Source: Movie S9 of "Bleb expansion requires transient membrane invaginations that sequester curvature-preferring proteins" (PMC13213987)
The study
The authors film blebs, rounded outward bulges of the plasma membrane, in cultured cells and ask how membrane shape and membrane proteins are organised while blebs form. They pay particular attention to inward membrane folds at the bleb base, which they call sub-bleb invaginations (SBIs).

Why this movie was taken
It is a photobleaching (FRAP) experiment at SBIs. A live HT1080 cell co-expresses GFP-FBP17 (green), a cytosolic F-BAR protein that binds curved membrane and is used as the SBI marker, and mCherry-Cav1 (magenta), Caveolin-1, an integral membrane protein. Overlap of the two looks white. The methods say HT1080 cells were treated with 200 µM CK666 for bleb imaging. The red circle marks the area bleached with 488 and 561 nm lasers at full power for 1 s. Single merged confocal view; images 3 s apart, printed clock from -3 to 33 s, bleaching near time 0. Scale bar 2 µm.

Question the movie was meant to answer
After bleaching, does the signal of each protein return in the circled area, and how do the two compare?

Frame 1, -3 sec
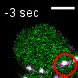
This HT1080 cell has pushed out a bleb, a bulge of plasma membrane nearly 5 µm across filled with cytosol. Blebs generally form when cortical contractility drives cytoplasm outward where the membrane is poorly held by actin. CK666 inhibits Arp2/3-driven branched actin assembly, which probably favours this behaviour.

GFP-FBP17 occupies two pools: a diffuse cytosolic one throughout the bleb and bright clusters along its base, where its F-BAR domain presumably holds curved membrane at sub-bleb invaginations. mCherry-Cav1 concentrates at the same sites, with only sparse signal along the bleb's outer rim, so the integral membrane protein is enriched at the base rather than spread evenly over the bulge. In the circled invagination Cav1 extends to either side of the FBP17-rich core, suggesting that the two share a membrane domain without matching exactly; the folds themselves are too fine to resolve here.

Bleaching will test turnover. FBP17 could be replaced by exchange with the surrounding cytosol, whereas Cav1 must arrive through the membrane or on vesicles, and in other cells its oligomers in caveolae exchange slowly. Before the bleach, both proteins are strongly present in the circle, and neighbouring invaginations outside it offer an unbleached comparison.

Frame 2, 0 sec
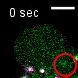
The bleach has erased the fluorescent Cav1 in the circled invagination and about 60% of its FBP17 signal above the cytosol. This loss does not mean the proteins left or the fold collapsed: dark molecules are probably still in place. A faint FBP17 patch remains where the bright core was, either unbleached residue or the first replacement from cytosol; one frame cannot separate these.

The cytosolic FBP17 pool has dimmed to about half throughout the bleb, far beyond the circle, while clusters at the opposite side of the base stay bright. The simplest reading is that soluble FBP17 diffuses through the laser spot within the 1 s exposure and spreads the loss through the bleb's small volume, whereas the clustered protein is held longer. Some stray-light bleaching could contribute.

The cluster touching the circle's outer edge has lost more than half of its Cav1 but keeps nearly all its FBP17, so it was probably partly bleached and, contrary to my earlier note, is not a clean unbleached comparison. Its FBP17 may already have been replaced from the cytosol, or been hit less.

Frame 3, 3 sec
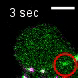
FBP17 is already reloading onto the bleached invagination. The faint patch left at 0 s has become a brighter, compact cluster at nearly the same spot, clearly above the surrounding cytosol. Diffusion alone would only refill the circle evenly, so fresh GFP-FBP17 is probably binding there, which suggests that the curved membrane or its binding partners survived the bleach. Some of the first residue may have been unbleached protein, but the added signal points to replacement within seconds.

The cytosolic FBP17 in the bleb has also brightened, regaining about 40% of what it lost, as expected if unbleached protein flows in from the cell body through the bleb neck. That would restore the supply for exchange.

Cav1 shows no detectable return in the circle, consistent with slower delivery through the membrane or on vesicles, though 3 s is too short to call it immobile. Outside the circle, the middle cluster at the base has lost about a quarter of its Cav1 while its FBP17 has changed much less. Cav1 may be leaving that fold, or its Cav1-rich part may be slipping out of focus. The far-side cluster holds most of both proteins.

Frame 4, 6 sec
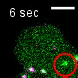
FBP17 keeps accumulating on the bleached invagination. Its cluster is brighter than at 3 s and holds the same position, while the cytosolic FBP17 around it has not clearly risen. This contrast strengthens the case for binding from the soluble pool, because simple refilling would lift the whole circle together. It also makes unbleached residue a poor explanation for most of the signal, although a small focus shift could add to the gain. The binding site has therefore probably persisted, with FBP17 molecules coming and going on it within seconds.

Cav1 still shows no clear return in the circle, while it remains bright in the clusters at the far side of the base, so general fading of mCherry cannot explain its absence. The two proteins' recoveries are now plainly diverging: FBP17 can exchange on a fold whose visible Cav1 has not been replaced.

A small Cav1 spot has appeared within the bleb's outline, possibly a vesicle or a patch of membrane entering focus; one frame cannot tell.

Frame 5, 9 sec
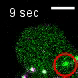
FBP17 continues to load onto the bleached invagination, which now carries a fuller, more evenly bright cluster at the same position, while the cytosolic pool around it stays about level. The increase over the last 3 s is smaller than the initial reappearance and partly a change in the cluster's shape, so recovery may be slowing as binding and release approach balance; intensity measurements would be needed to confirm that. The stable position suggests that the fold, or the binding partners on it, keeps recruiting FBP17 to one site.

Cav1 has still not rebuilt its domains beside this cluster. A few faint specks next to it are close to the noise and do not yet count as recovery, while Cav1 persists in the unbleached clusters across the base.

The Cav1 spot seen inside the bleb at 6 s is gone from its place. It may have been a vesicle that moved or left focus, or just noise, and nothing links it to delivery into the circle.

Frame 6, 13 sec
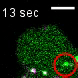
FBP17 on the bleached invagination has stopped rising noticeably. Its cluster is about as bright as at 9 s but more compact, so binding from the cytosol and release are probably near balance. This fits the slowing suspected earlier, although a fold slightly out of focus could also hide a small gain.

Cav1 may be showing its first trace of return. A small spot carrying both markers now stands out beside the FBP17 cluster, close to one of the specks I put down to noise at 9 s. It could be a little Cav1 arriving by membrane diffusion or on a vesicle, or a structure drifting into focus. It is far weaker than the pre-bleach domains, so most Cav1 there remains unreplaced.

The bleb has begun to narrow. Its far side and the unbleached base clusters have moved inward by 0.1–0.2 µm and the far shoulder of its apex has sunk by about 0.2 µm, while the rest of the apex and the bleached side have hardly moved. Uneven movement fits early retraction better than a shift of the whole bleb. Cav1 still marks the far-side and middle clusters.

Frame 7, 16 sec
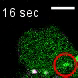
FBP17 on the bleached invagination has stayed near its plateau. Its cluster is about 15% dimmer and flatter than at 13 s but occupies the same site, a change within the flicker expected from a small focus shift or from binding and release in balance. The far-side cluster, outside the circle, did not dim, so the dip is not shared by the whole base.

The middle cluster is losing its proteins unequally: its Cav1 has fallen by about 40% in this interval, after earlier losses, and its FBP17 by only about a fifth. A simple loss of focus would be expected to dim both alike if they fully overlapped, so Cav1 may be leaving first.

Cav1 has not built on its possible first return in the circle: the small spot beside the FBP17 cluster is fainter, which weakens the case for delivery. Cav1 remains strong in the far-side cluster, so the difference between the proteins holds.

The bleb's far edge and that cluster have moved inward by another 0.1 µm or so, while the bleached side barely moved. This continues the narrowing, probably early retraction, though focus drift could mimic it.

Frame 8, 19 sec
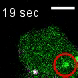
FBP17 on the bleached invagination has rebounded: the cluster that looked thin and dim at 16 s is fuller and rounder at the same site. The earlier dip was therefore probably flicker from focus or binding and release, not loss of the coat. The site has now held FBP17 through several frames, which supports a persistent fold exchanging protein with the cytosol at a fluctuating plateau, although a late slow gain is possible.

Cav1 has not followed. Only faint specks lie beside the cluster, no stronger than before, while Cav1 stays bright in the far-side cluster.

The middle cluster at the base is no longer distinguishable in either marker. Its Cav1 had been declining since about 3 s, whereas its FBP17 held until 13 s and then dropped abruptly, so the two proteins did not fade together. Cav1 may have left before the FBP17 coat came off and the fold flattened or dispersed; an uneven structure slipping gradually out of the focal plane could look similar. The far-side cluster has shifted inward by roughly another 0.1 µm, in keeping with slight narrowing of the bleb or continued drift.

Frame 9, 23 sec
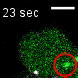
FBP17 remains loaded on the bleached invagination. Its cluster is at least as bright as at 19 s but has stretched into a short, slanted streak over the same site. The FBP17 coat may be following a fold that is tilting or changing shape, though a single frame of this could be focus or noise. The persistence supports continued exchange around a plateau, possibly with a slow late gain.

Cav1 has still not rebuilt its flanking domains inside the circle, while the far-side cluster stays bright in both markers. Just outside the circle, toward the cell body, a Cav1 structure has brightened again. It is not new: Cav1 was stronger at that place before the bleach and until 3 s, so a resident membrane patch moving in and out of view is likelier than an arriving vesicle, and it does not count as recovery.

The bleb's apex now lies roughly 0.2 µm closer to the cell, while its sides have barely moved. That adds some support for early retraction, although the dim, noisy edge makes the distance uncertain.

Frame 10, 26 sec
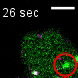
FBP17 still occupies the bleached invagination, where the slanted streak has become a broader, rounder cluster at the same site. The streak was therefore probably a passing change in shape or focus, not lasting deformation of the fold. The surrounding cytosol has not brightened to match, so continued binding there remains the best explanation, with a slow late gain still possible.

A small Cav1 spot now lies inside the circle, but about 0.7 µm from the FBP17 cluster and near the circle's edge. It could be a vesicle or membrane patch that has moved in or come into focus; the Cav1 domains flanking the fold have not been rebuilt.

The bleb's far side has moved inward by roughly 0.2 µm, and a Cav1 patch on the apical rim also lies deeper. The far-side base cluster did not follow and has broadened, with FBP17 and Cav1 slightly offset. This favours bleb shrinkage over whole-bleb movement, though a focus change remains possible.

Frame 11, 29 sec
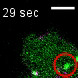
FBP17 still coats the bleached invagination, in a slightly more compact cluster within about 0.1 µm of its earlier position. It gained no brightness in this interval, and the unbleached far-side cluster has also become somewhat brighter in FBP17 since 23 s, so the site fits a plateau of binding and release better than a late recovery of its own.

Cav1 is returning weakly. A faint trace now runs along the side of the FBP17 cluster facing the cell body, and a dim patch carrying both markers lies about 0.7 µm from it. The spot inside the circle at 26 s has gone, and another has appeared near the edge facing the cell body, about 0.6 µm from the cluster. A single vesicle could have moved, but two structures crossing the focal plane are equally possible. All of this is far below the pre-bleach Cav1. The unbleached far-side cluster keeps both proteins, though its Cav1 has dimmed by about a fifth while FBP17 has not.

The bleb's far side has moved inward by about another 0.1–0.2 µm and its apex by 0.2–0.3 µm, adding support for shrinkage. The apical Cav1 patch has become fainter and more spread out along a shallow dip in the rim, perhaps slack membrane buckling, though the noisy edge leaves this uncertain.

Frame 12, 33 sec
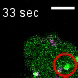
FBP17 remains loaded on the bleached invagination as a bright, rounder cluster, which has drifted about 0.4 µm toward the cell body since the bleach. Over 33 s its signal was close to the displayed pre-bleach level by 6–9 s and then fluctuated, as expected if molecules from the cytosol keep replacing those on a persistent curved membrane. The pre-bleach core was saturated, so the recovered fraction is an upper limit.

Cav1 has returned a little but has not rebuilt its original domains. The patch carrying both markers, dim at 29 s, is now clear about 0.6 µm from the FBP17 cluster, on the side where a Cav1 domain flanked the fold before the bleach, and a fainter band of Cav1 lies along the edge of the cluster itself. Together they bring the Cav1 in the circle to at most about 30% of its pre-bleach signal. This could be limited delivery or a neighbouring structure drifting into focus. Cav1 therefore exchanges much more slowly than FBP17 here, consistent with stable membrane assemblies.

The bleb's apex and far side have drawn in by roughly another 0.1–0.2 µm, supporting retraction. A brighter Cav1 patch now lies inside the apical rim, perhaps on infolded membrane or a vesicle, but its origin cannot be traced.

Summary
An HT1080 bleb holds soluble GFP-FBP17 in its cytosol and clusters of FBP17 with mCherry-Cav1 along its base, marking sub-bleb invaginations. The bleach, seen at 0 s, removed the visible Cav1 and about 60% of the FBP17 from one invagination and halved soluble FBP17 throughout the bleb, probably because it diffused through the laser. FBP17 formed a brighter cluster there by 3 s, neared its displayed pre-bleach level by 6–9 s, then fluctuated, with a dip at 16 s. Fresh molecules were probably binding to a fold that outlived the bleach. Cav1 stayed near background at first and crept up late, without rebuilding its flanking domains by 33 s.

From about 13 s the bleb retracted: its visible area fell by about 30%, and its apex and far side drew in by nearly 1 µm. The far-side cluster moved about 0.7 µm toward the cell body and the bleached side, and the recovering cluster about 0.4 µm toward the cell body, so the base moved as the bleb shrank. Focus drift could contribute.

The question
FBP17 returns within seconds; Cav1 returns slowly and only in part within 33 s. Both proteins are strong at -3 s; at 6 s FBP17 has re-formed a cluster without comparable Cav1, and the contrast persists at 16, 23 and 33 s. Cav1 in the circle was about 7% of its pre-bleach signal at 13 s, 16% at 26 s and 29% at 33 s. These are upper limits, because the pre-bleach core was saturated and the late gain lies mostly in a patch about 0.6 µm from the FBP17 cluster and a faint band along it, which could be delivery or structures drifting into focus. FBP17 rose about a fifth further after 23 s, but the unbleached far-side cluster did too, so that is not recovery. The cluster touching the circle lost over half its Cav1 but kept its FBP17 and showed no lasting Cav1 regain; it lies at the frame edge, so it is weak support. Far-side Cav1 persisted but faded by about a third after 3 s, so mCherry fading may hide some recovery without explaining its absence. In other cells most caveolae stay immobile at the plasma membrane (PMC7939723). One cell, 33 s and saturated pre-bleach signal leave the recovered fractions approximate.

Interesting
1. Cav1 gathers in a patch inside the apical rim at 33 s, with little FBP17, as the bleb draws in. In another movie of this study (S6), Cav1 also appears along the rim of a shrinking bleb. It could mark slack membrane folding inward, as a bleb model predicts when the cortex shrinks faster than the membrane (PMC4632591), or a vesicle. The patch is clear; its identity is uncertain. Fast volumetric imaging with a membrane dye and an extracellular quencher would separate these.

2. The middle base cluster loses Cav1 before FBP17: Cav1 halves between -3 and 13 s while FBP17 holds, then both vanish by 19 s. Cav1 may leave a fold before its F-BAR coat comes off. Confidence is low to moderate, since an uneven structure leaving focus could look similar. Z-stacks with a membrane marker, followed by correlative electron microscopy, would test this.

3. Cav1 flanks FBP17 on both sides of the bleached invagination before bleaching, so they may occupy adjoining parts of one fold, such as a tubule and neighbouring caveolae. The far-side cluster's offset is weaker evidence: it is under 0.15 µm, present from the start and in the same direction as in other clusters, so channel misregistration could cause it. Simultaneous two-channel super-resolution with bead registration would test it, and Cav1 depletion would show whether FBP17 binding depends on Cav1.

